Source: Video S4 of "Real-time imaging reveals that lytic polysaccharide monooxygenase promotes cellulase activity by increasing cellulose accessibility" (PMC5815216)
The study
The authors use high-speed atomic force microscopy (AFM) in liquid to watch the lytic polysaccharide monooxygenase TrAA9A (from the fungus Trichoderma reesei), alone or with a cellulase, on bacterial microcrystalline cellulose (BMCC) made by Gluconacetobacter xylinus. No living cells are filmed.

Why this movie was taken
To follow individual TrAA9A molecules (predicted about 6 nm across) on BMCC ribbons, with TrAA9A alone. The sample is a thin, never-dried BMCC film on a poly-lysine-coated slide, imaged at room temperature. Single panel, peak force error channel: colour is the AFM feedback error (bar -500 to 300 pN), which emphasises edges and is not a direct height. There is no fluorescent label. The paper does not explain the black circle. 256 x 256 pixels; about 3 h in total, played at about 1800 times actual speed. The caption gives a 1.5 Hz scan rate, the methods 2 Hz; no clock is printed and the exact frame interval is unsure. Scale bar 150 nm.

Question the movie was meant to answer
How do TrAA9A molecules behave on a cellulose ribbon over hours, and does the ribbon surface change?

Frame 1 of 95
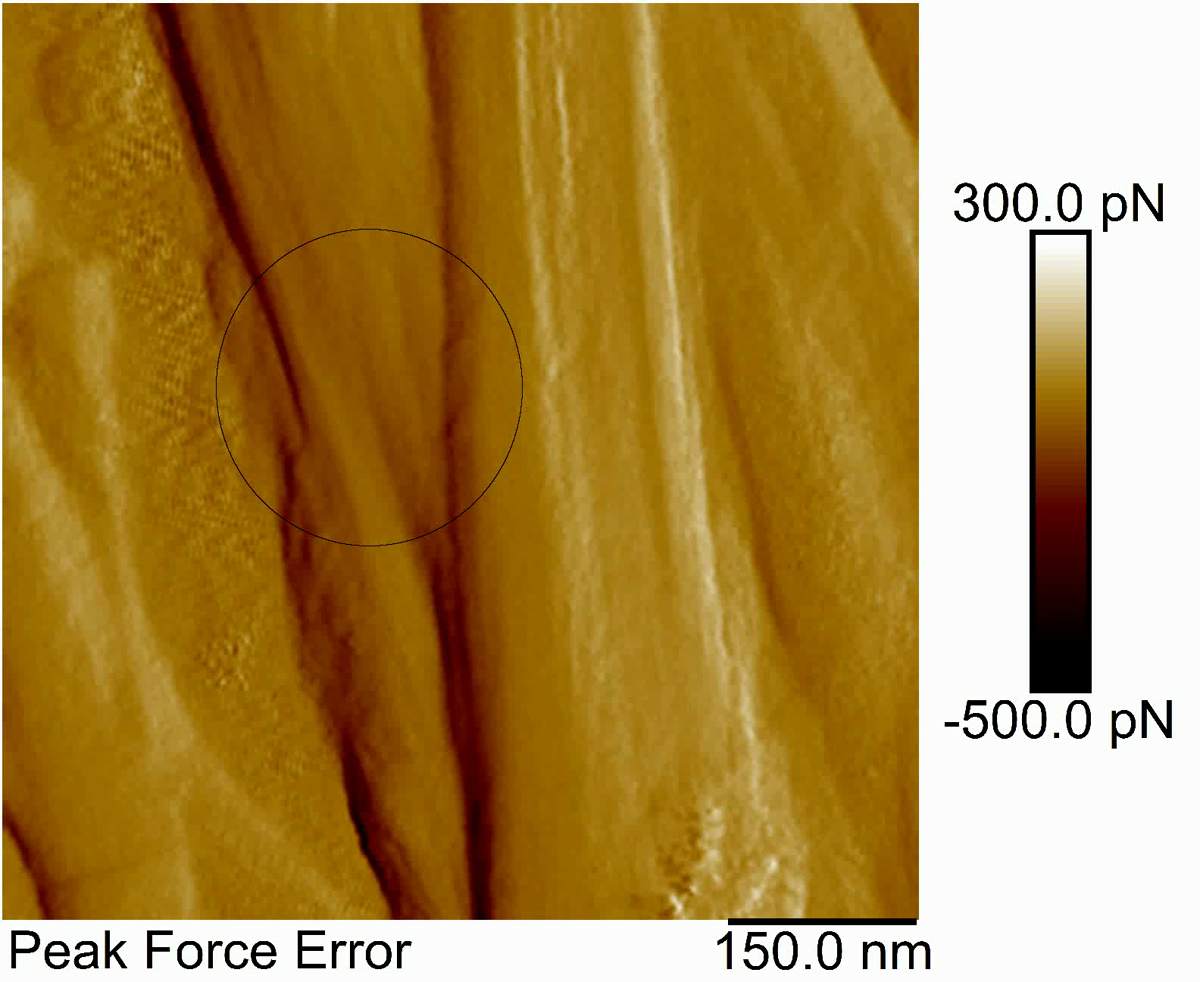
The cellulose ribbons are intact and smooth at the start, and no enzyme molecule can be picked out with confidence. Each ribbon is a bundle of microfibrils that the bacterium spun out side by side, in which glucan chains pack into crystals by hydrogen bonding and stacking. That order shows as fine lengthwise ridges, with deep clefts where neighbouring bundles meet, including the two that cross the circled region.

TrAA9A is a copper enzyme. From other work, LPMOs of this family lay a flat active face on crystalline cellulose and, given a reductant and O2 or H2O2, oxidatively break chains in place, without needing to pull a chain out of the crystal. A cut would leave new chain ends and might loosen the local packing, so the experiment asks whether molecules bind, stay, move or leave, and whether the ribbon then frays, splits or thins.

A 6 nm enzyme covers only about two pixels here, so single molecules will be near the limit of detection. The one rough patch, on the broad ribbon's lower end, could be adsorbed protein, loose cellulose or unstable tip feedback. This frame also cannot tell whether enzyme has already bound, so it serves as the structural baseline.

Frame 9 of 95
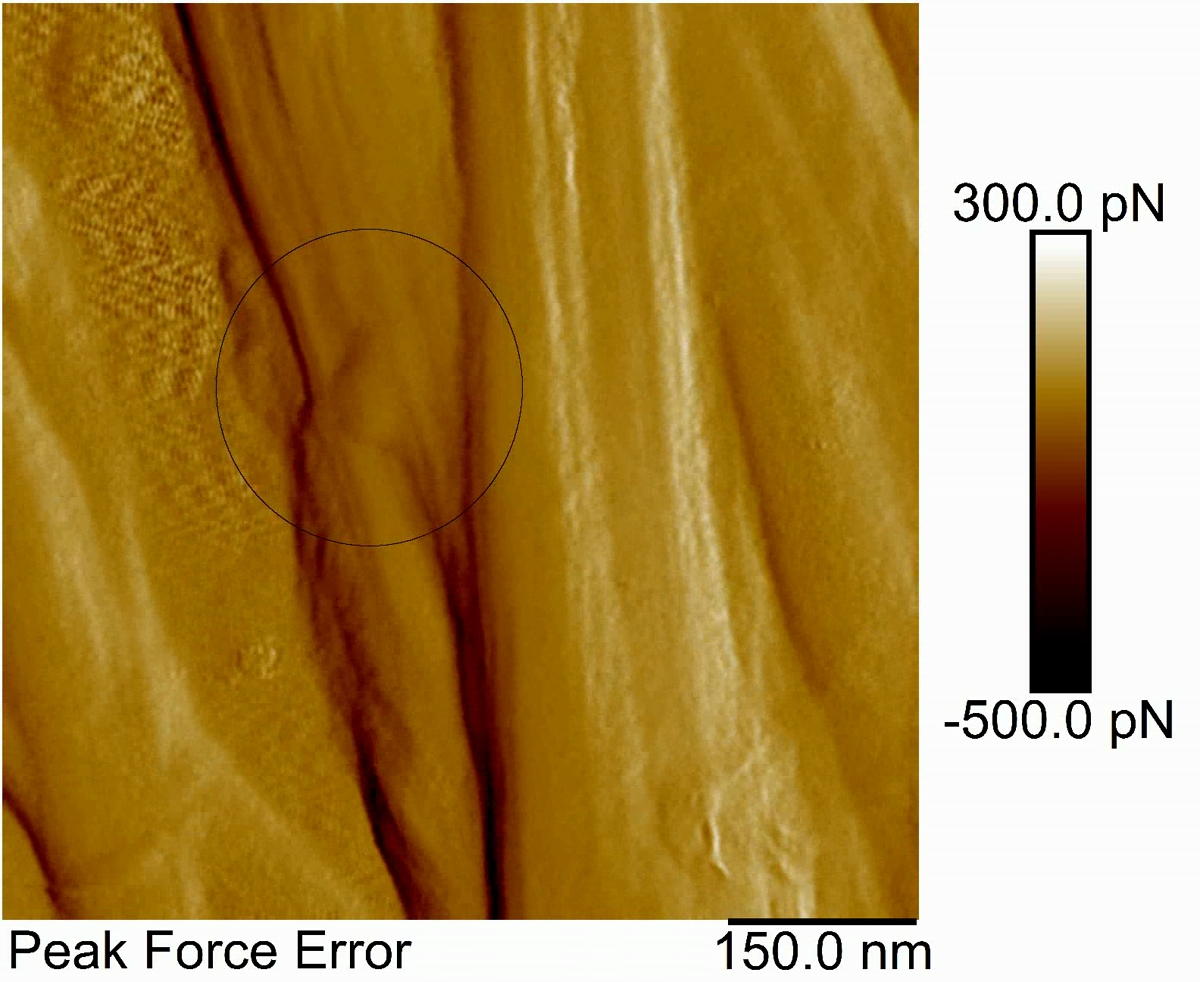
The middle cellulose bundle has rearranged locally. Its ridges first ran unbroken through the circled region. Then, within one scan late in the interval (about two minutes), they gave way to a curved shoulder crossing the fibril axis beside the kink in the left cleft. It stays in the next two scans, so a passing tip slip is unlikely.

The shoulder spans several tens of nanometres, much more than one 6 nm TrAA9A. I read it as microfibrils buckling, shifting or lifting together, though a settled clump of material could look similar. Oxidative cuts could have weakened the packing and released strain, but no enzyme is visible at the site, and tip force or relaxation of the hydrated film could do the same.

Near the broad ribbon's lower end, the rough patch resolves into two things. Small dark specks scatter around it and clear within the first five or six scans, so they were loosely held; protein, cellulose debris and unstable tip feedback all remain possible. What stays is a sharp fold, probably a loose piece of cellulose. Elsewhere the ribbons keep their width and ridges, without general fraying; the sideways shift is drift.

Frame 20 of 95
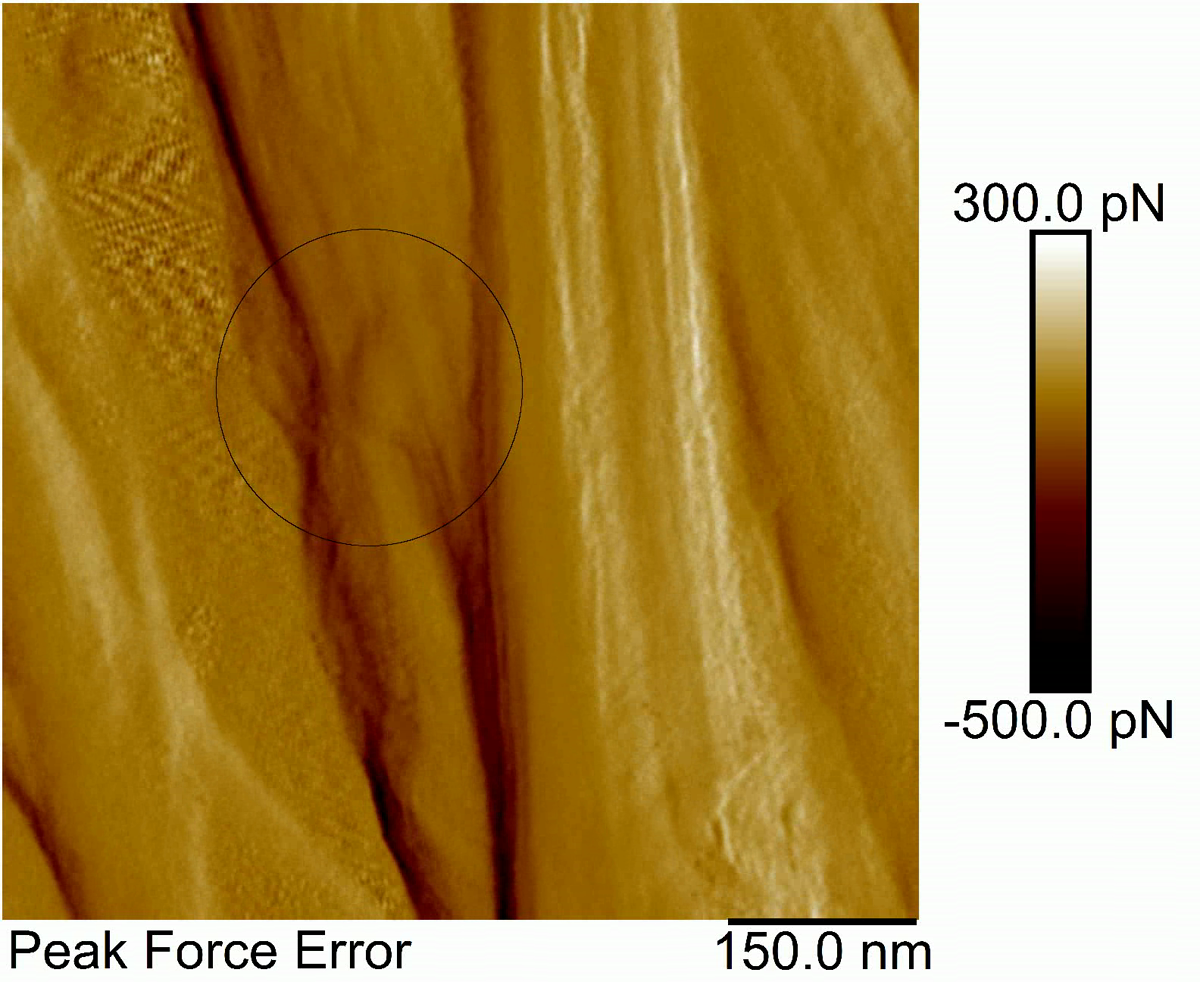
The rearranged microfibrils in the middle bundle have settled: over roughly twenty minutes the curved shoulder neither springs back nor spreads along the ribbon. That persistence favours a stable shift in packing over material passing through, though a stuck clump remains possible. The neighbouring left cleft keeps its kink; its blurring at the bend in the last scans comes with a similar softening along the distant right-hand cleft, so it more likely reflects how the tip follows steep walls than microfibrils sagging together.

The fold near the broad ribbon's lower end is still changing shape, from one sharp crease to a looped, wrinkled patch. Loose cellulose probably flexes there under the tip.

No particle near 6 nm can be followed on the ribbons, so binding or movement of TrAA9A remains unshown. The ribbons otherwise keep their ridges and width, so any oxidative cutting has not caused general fraying or thinning.

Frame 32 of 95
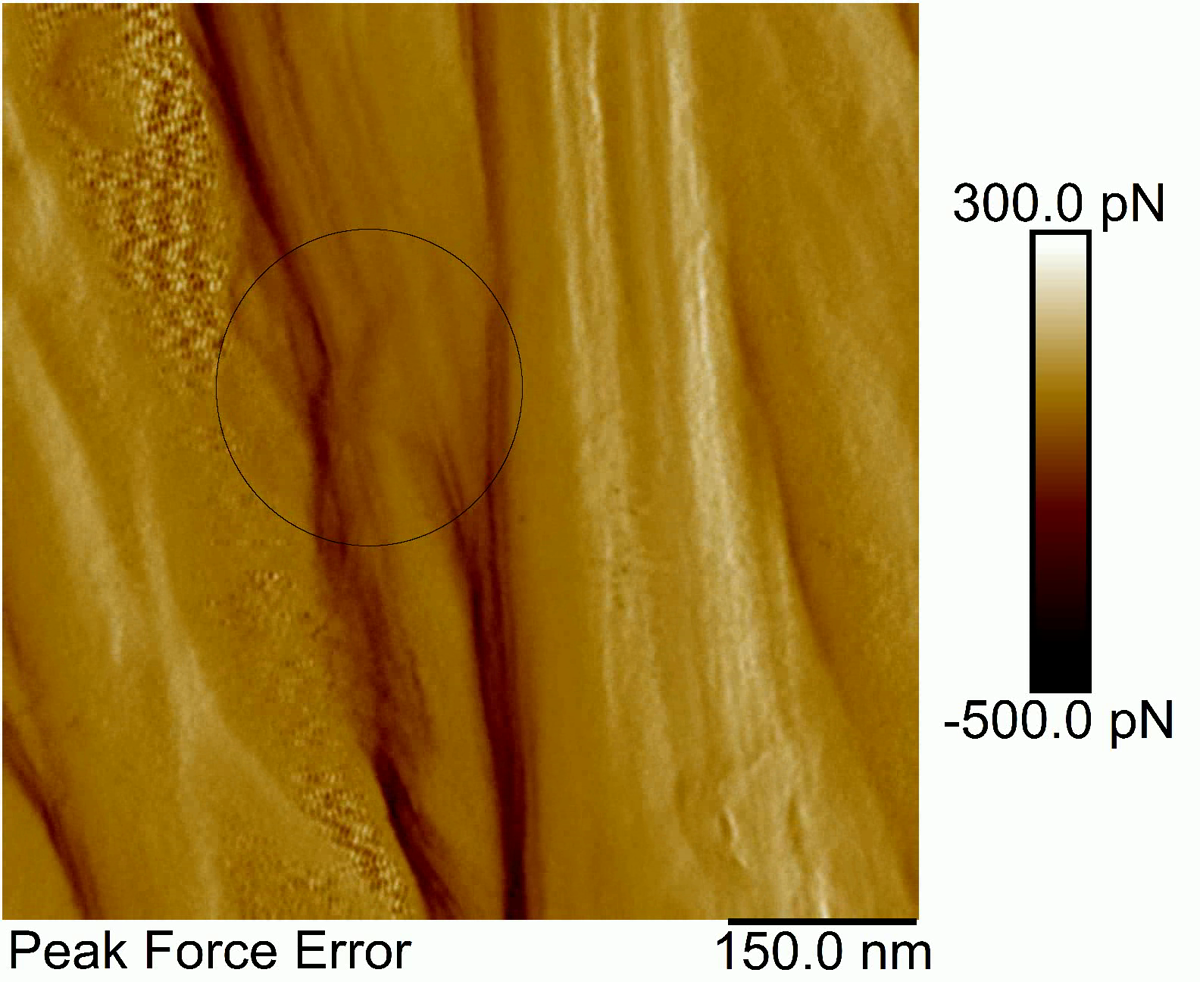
The middle cellulose bundle keeps its altered packing over roughly another twenty minutes, with no spread of the damage. The curved shoulder is fainter, and lengthwise ridges again run clearly down to it, so some displaced microfibrils have probably relaxed flatter without restoring the original continuous surface. Below it, a narrow side cleft still forks from the right-hand cleft, and its sharper tip by the end hints that a few microfibrils stand slightly apart there. The left cleft stays kinked, and the shaded slope of the left ribbon beside the bend narrows by roughly 15 nm, as if loose surface cellulose there has settled or shifted toward the cleft.

Near the broad ribbon's lower end, the loose fold flattens into a smoother flap, consistent with flexible cellulose being pressed down by the tip.

A few dark dots, roughly enzyme-sized, appear on the broad ribbon in the last two scans, in different places each time. They could be pits, adsorbed protein or noise, and two scans cannot decide. The grainy lattice growing on the left ribbon is probably feedback oscillation, not arrayed TrAA9A.

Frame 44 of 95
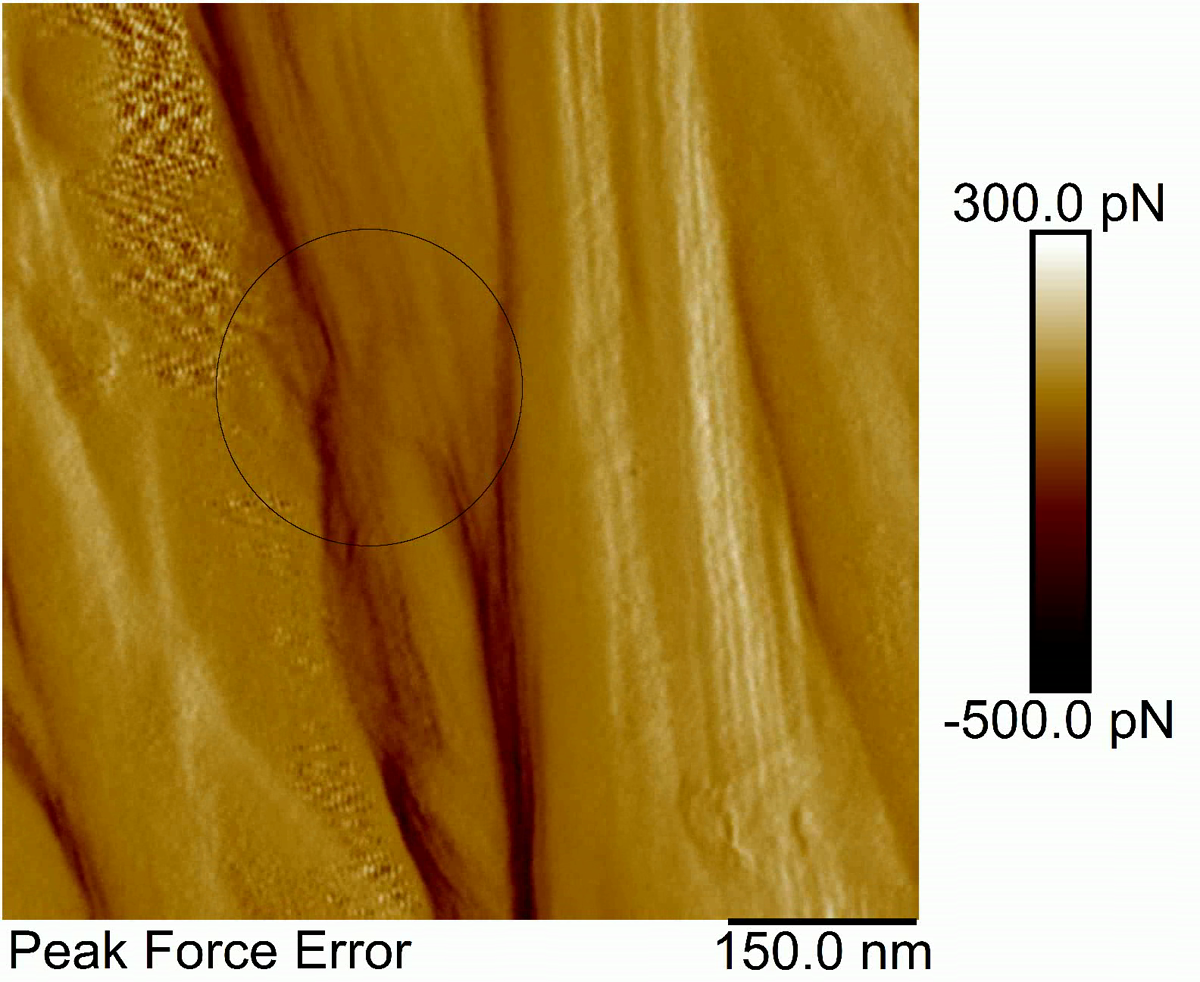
The cellulose has reached a quiet phase: over roughly another twenty minutes the rearranged middle bundle holds its new packing. Its curved shoulder has faded almost into the lengthwise ridges, while the kinked left cleft and the narrow fork off the right-hand cleft both persist. The displaced microfibrils have probably settled flatter, and the fork has not run further along the bundle, so nothing here suggests progressive splitting.

The dark dots on the broad ribbon are gone by the next sampled scan, a few minutes later. Lasting pits are therefore unlikely; briefly adsorbed protein or noise remains possible, so TrAA9A binding is still unshown. The loose flap at that ribbon's lower end keeps its outline but wrinkles again, so the tip had not pressed it down for good.

In the last scan, the left ribbon shows a ragged edge beside the grainy patch. It could be a lifted microfibril or unstable tip tracking, and later scans must decide.

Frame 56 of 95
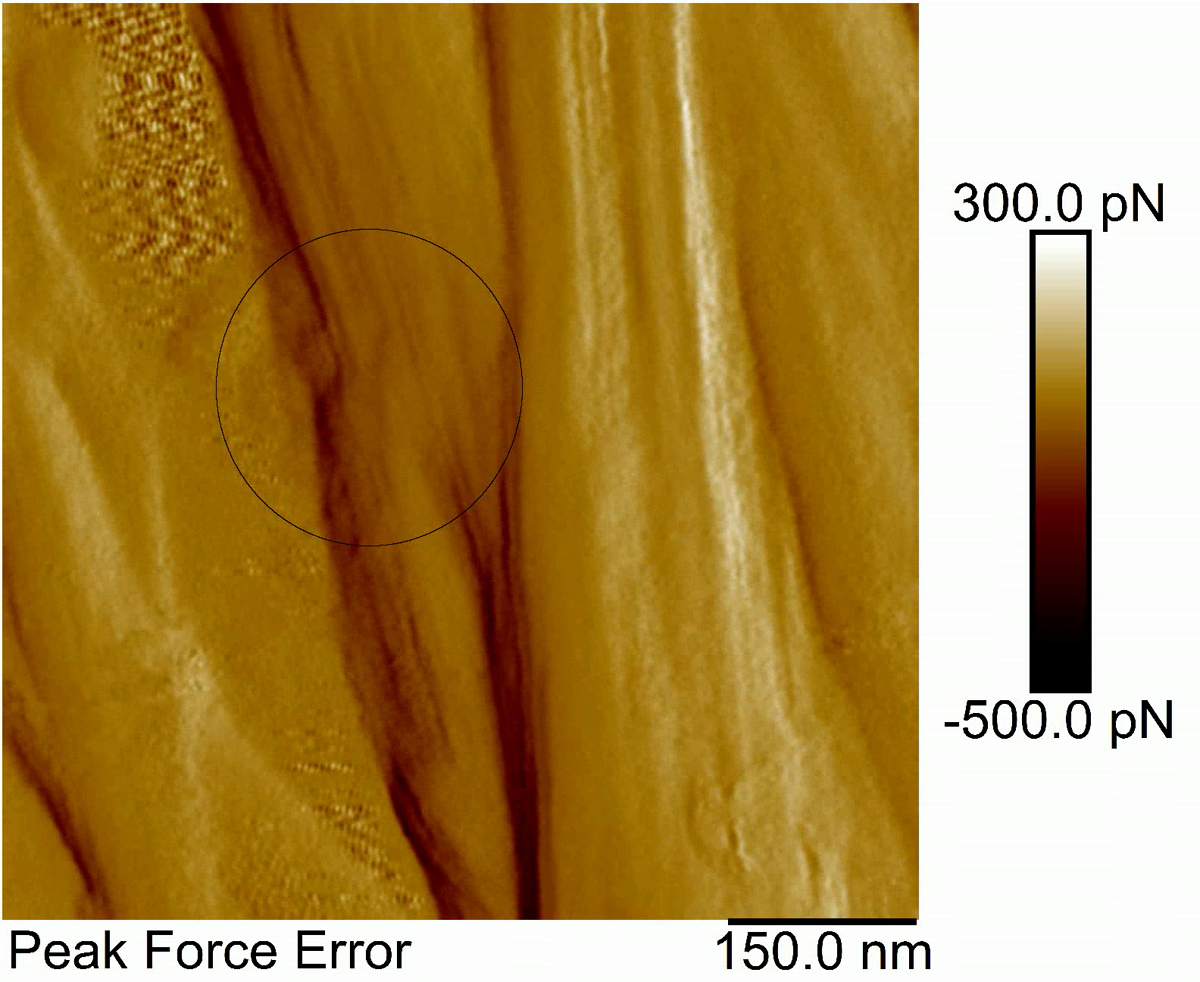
The broad ribbon may now carry small, short-lived visitors. Dark dots about the size of one TrAA9A return along its left crest, peak midway through the interval, fall to a close pair plus a few stray dots, then appear once more scattered between that crest and the right-hand cleft before vanishing. None is clearly held in place from one true scan to the next, so lasting pits are unlikely. Brief binding would fit: a related LPMO stays about one minute, without moving, on crystalline cellulose (PMC5638905), less than one scan here. But the dots are commoner in scans made in one vertical direction than in the reverse, which points to the tip dragging loose material or to feedback noise. Enzyme therefore remains only a candidate.

The same ribbon's right crest changes from several fine ridges to one sharper ridge midway through the interval and stays so. Surface microfibrils may have drawn together, though altered tip contact could do this. The ribbon does not thin.

A mound some 70 nm wide sits beside and across the right-hand cleft above the circle for two scans, then is gone; it is far larger than one enzyme and could be loose cellulose. The middle bundle's fork holds, while the left cleft's kink ends as a small rounded bump, perhaps a displaced microfibril. The left ribbon's ragged edge disappears, favouring unstable tracking, but a new rough knot appears lower down.

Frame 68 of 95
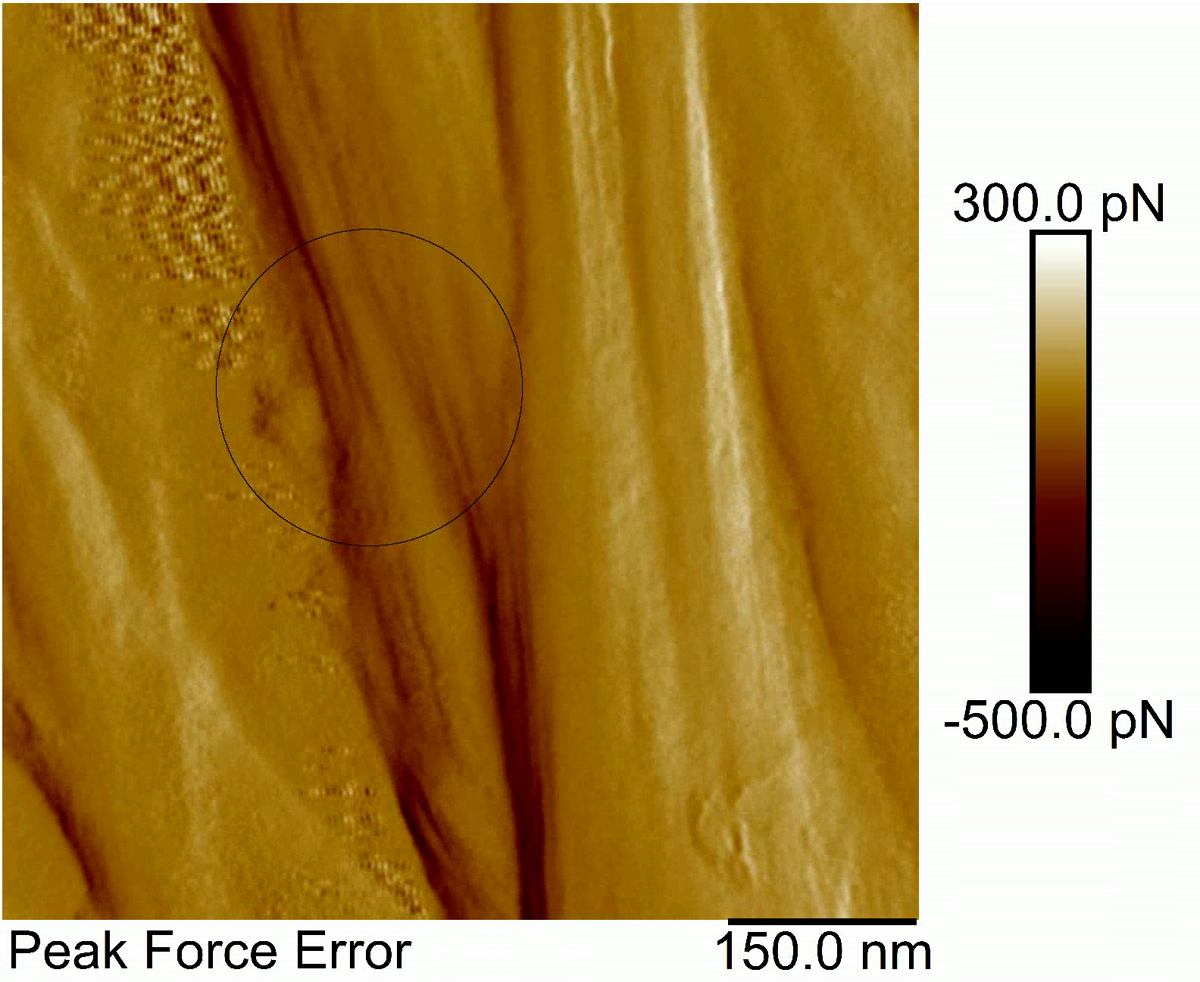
The middle cellulose bundle rearranges a second time, and the movie catches the slip as it happens. The left cleft stays kinked for about two-thirds of the interval. Then, partway through one upward scan, the image breaks at the kink: lines recorded before the tip reached it still show the old bend, and lines recorded after show nearly parallel ridges, with the fork off the right-hand cleft lengthening up the bundle through the circled region. Microfibrils held out of line have probably slipped into a straighter path within about a second, opening a seam between neighbours. That the slip came as the tip crossed the kink suggests that the tip triggered it. Oxidative cuts could still have weakened the bundle beforehand, but nothing here reports them.

Earlier, a low mound on the left ribbon just outside the circle shifts its edge and fades. A small curl at that ribbon's margin, below the circle, comes one scan before the slip. In the scan after it, an irregular clump lies beside the former kink and persists, detached from the cleft. Tens of nanometres long, it exceeds one TrAA9A, so I favour displaced cellulose, perhaps freed by the slip, though clustered enzyme is possible.

The rough knot lower on the left ribbon smooths away, so it was no lasting damage. The broad ribbon keeps its width, with no clear return of the enzyme-sized dots.

